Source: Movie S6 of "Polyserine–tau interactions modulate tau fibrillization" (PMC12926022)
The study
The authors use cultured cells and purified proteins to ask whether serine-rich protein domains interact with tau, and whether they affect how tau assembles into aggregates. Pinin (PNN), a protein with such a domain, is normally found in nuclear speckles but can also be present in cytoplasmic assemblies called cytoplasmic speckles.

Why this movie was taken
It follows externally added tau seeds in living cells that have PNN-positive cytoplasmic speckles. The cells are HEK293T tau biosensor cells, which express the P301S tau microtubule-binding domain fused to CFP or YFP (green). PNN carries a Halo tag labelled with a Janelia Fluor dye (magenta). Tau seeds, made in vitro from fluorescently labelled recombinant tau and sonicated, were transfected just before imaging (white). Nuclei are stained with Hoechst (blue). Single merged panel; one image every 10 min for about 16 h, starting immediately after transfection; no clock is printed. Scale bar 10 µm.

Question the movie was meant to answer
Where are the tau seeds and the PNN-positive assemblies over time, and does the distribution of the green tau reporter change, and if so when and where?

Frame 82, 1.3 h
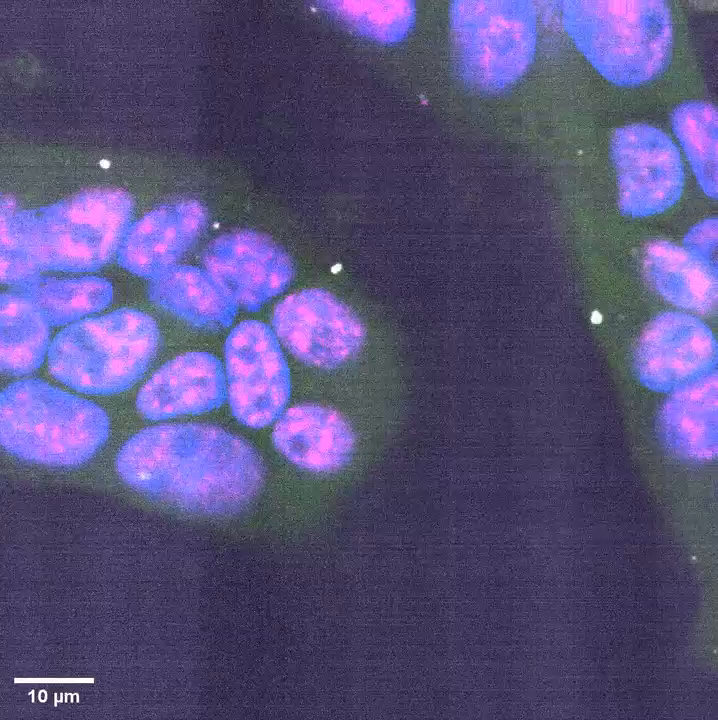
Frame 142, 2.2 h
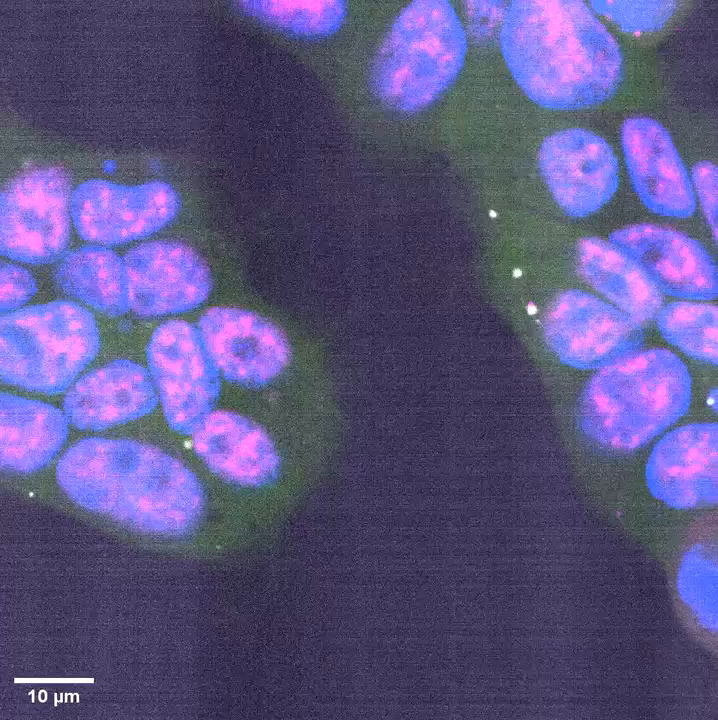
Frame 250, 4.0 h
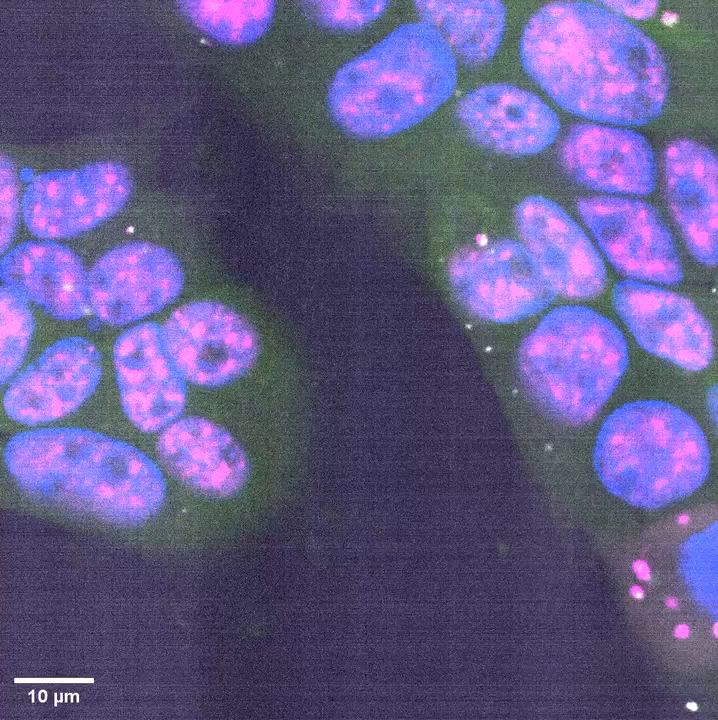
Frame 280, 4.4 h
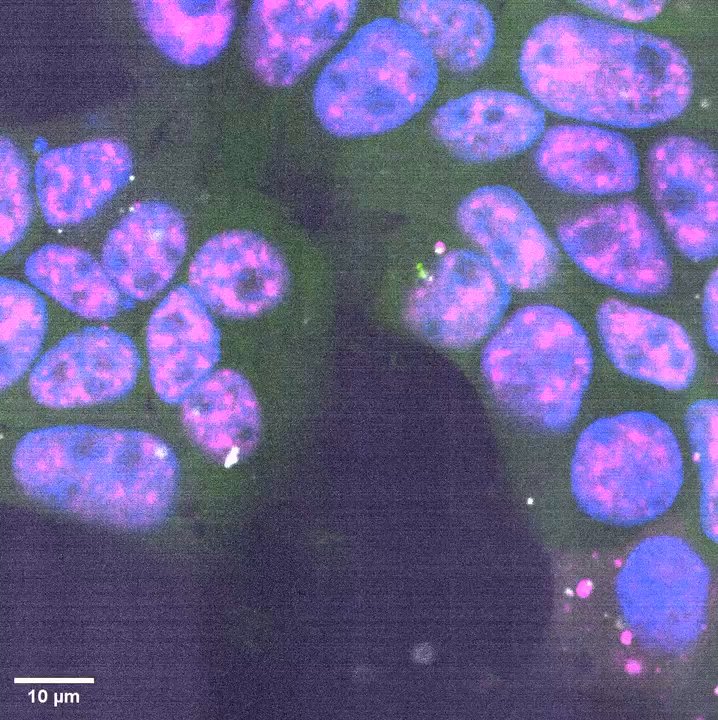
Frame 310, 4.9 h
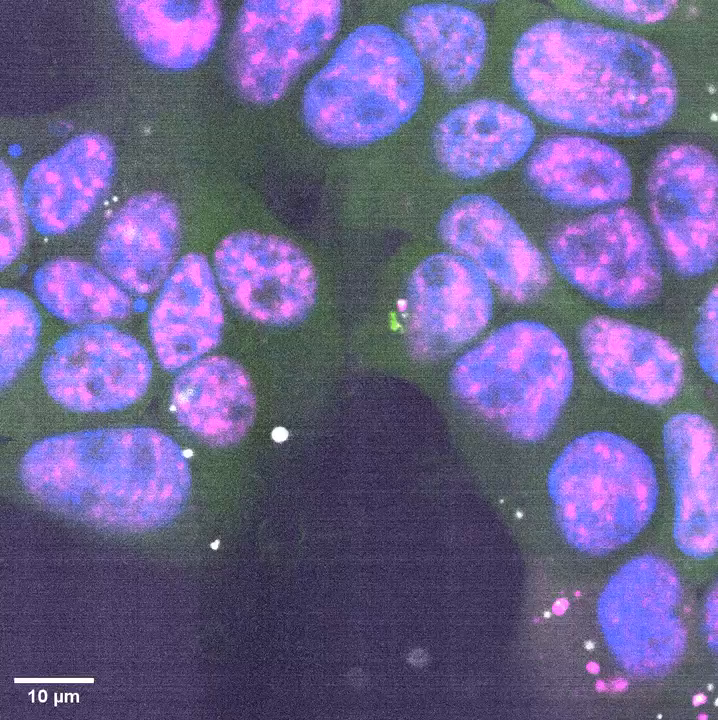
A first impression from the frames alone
Order of arrival at the first conversion site: seed first, then PNN signal, then reporter. Seen: seed at this margin looks PNN-free at 1.3-1.8 h. A PNN-coloured fringe is present by about 2.2-2.7 h, distinct PNN bodies sit with the seed through 4.1 h, and reporter appears only at 4.1-4.4 h. The nucleus stays uncondensed with speckles, so mitotic exit does not explain this PNN body. Inference: the seed may have recruited or nucleated cytoplasmic PNN before templating tau, which reverses the simple picture of seed landing on a pre-formed PNN speckle. Alternatives are a different seed replacing the first, a PNN body coming into focus, or seed-channel bleed and motion between exposures.

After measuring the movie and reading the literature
Pinin signal builds up on one tau seed
In one cell, a bright tau seed reached the cell edge without visible pinin, gained a growing pinin cap from about 20-40 minutes later, and only about two and a half hours after that did the cell's own tau begin to cluster beside it; two other converting sites in the same movie did not follow this order, and how the pinin got there was not tested.

Limits first: this is one cell. The tests that would settle cause (separate channels at 1:30-2:00, z-stacks, a lysosome marker, non-tau particles) cannot be run on a merged movie, and the idea that pinin (PNN) must arrive before templating came out against.

What is seen. Each exposure is held for ten frames; matching Fig. 1E puts f125 at 2:10. A bright seed, absent at f75, lies on the colony margin at f85 and moves steadily toward one nucleus, from 11.1 to 6.7 um by f185, with a 0.6 um step where PNN becomes clear. It is probably one particle. Its rim starts with no PNN excess (1 and 3 grey levels; control detections 0), then climbs unevenly through 8, 7, 17, 15, 26, 12, 21, 13 to about 33 at f195; a second measure agrees. The cap changes side between exposures, so it is not a fixed channel shift. Reporter appears at f265, about 2.3 h after the clear cap, and by f285 lies beside the PNN body.

How general. Of three conversion sites followed in the movie, one shows this order. In the bottom cell reporter appears on a PNN-free seed at f575 and PNN one exposure later; the three-nucleus group converts with no visible PNN body. Of 16 initially PNN-free seed tracks, one gains a lasting cap before reporter, two gain it with reporter present, and 13 gain none; some may be outside cells. No repeat in an interphase cell was found in three other movies (S3, S4, S5).

What it means. Seeds come from outside, so a PNN-free start is expected. How PNN reached the seed is untested. A faint PNN-coloured spot 1.9 um away at f105, docking on ready-made SRRM2 bodies in S4, and the many seeds that never gain a cap favour an encounter with existing material. The gradual rise, with no body of the final size in focus beforehand, keeps seed-driven growth possible. The bright white display also hides PNN: the PNN panel at 2:10 covers the seed where the movie shows a crescent.

In print. The paper plots this very cell from 2:10 and says seeds localize within speckles; Fig. 7 draws that model. Fig. 1D shows a PNN-negative seed becoming PNN-positive before reporter, in mitosis. PMC9934293 reported polyserine-driven recruitment and aggregates starting with or without a condensate. What is left as new is the set of omitted early exposures from one cell.

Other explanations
1. Seed met a pre-existing PNN speckle (the paper's model): for, f105 spot, free puncta, S4 docking; against, no body of comparable size seen beforehand in this plane. About 55%, not excluded.
2. PNN present from the start but hidden under the white core: for, Fig. 1E PNN panel at 2:10; against, rim excess only 1-3 at 1:30-1:40 with the core redder later, not earlier. About 10%.
3. PNN body coming into focus: single panel, no z-stack; against, contact held for over 2 h while the pair moves and turns. About 10%.
4. Different seed replacing the first: other seeds lie near at f135-145 and f165-185; against, smooth path in the nuclear frame, 0.6 um at the key step. About 5%.
5. Dye bleed or fixed channel offset: control rims are zero and the cap changes side; Fig. S3 has bright seeds with an empty SRRM2 panel. About 3%.
6. Halo dye or Halo protein in an endolysosome fusing with the seed vesicle: no marker, untested. About 10%.
7. Motion between sequential exposures: may add one-frame crescents, including the bottom seed at f585 where green and magenta lie on opposite sides; it cannot give the target's lobe over hours. About 3% for the target.

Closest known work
Nearest: PMC12926022 (opened; source): same cell and sequence from 2:10; left as new are only the earlier exposures without PNN and the uneven build-up, in one cell.
PMC9934293 (opened passages): polyserine of SRRM2/PNN drives recruitment to tau aggregates; SRRM2-positive aggregates start near CSs (41.2%) or MIGs (25.5%), or without a visible condensate with later recruitment (33.3%); PNN reported likewise. Same recruitment and both orders of condensate versus reporter; seeds were brain extract not followed by label in the passages read, so seed versus PNN order is not given there.
PMC13524881 (opened passages): tau is needed for SRRM2 to enter the cytoplasm under oxidative stress; no exogenous seed tracking with PNN found.
PMC12934672 (opened passages): labelled seeds and nuclear aggregates; this order not addressed in the passages read.
PMC8243890 (abstract only): pathological tau drives SRRM2 into neuronal cytoplasm.
PMC7554625 (abstract only): applied tau oligomers and fibrils associate with RNA-binding proteins.

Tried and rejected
Field-wide count of magenta near white spots was contaminated by nuclear-edge speckles, so it was replaced by tracking, itself limited by repeat seeds, tracks near nuclei and no test of internalisation. Integrated lobe with a nuclear mask failed from about f205 (values 824, 197, 374, 11, 495) because the body overlies the nucleus. Phase-correlation drift gave zero shift at three steps and large residuals; replaced by nuclear template matching. A first run of the bottom-cell measure crashed and was rerun. Dye bleed and fixed offset were tested and rejected.

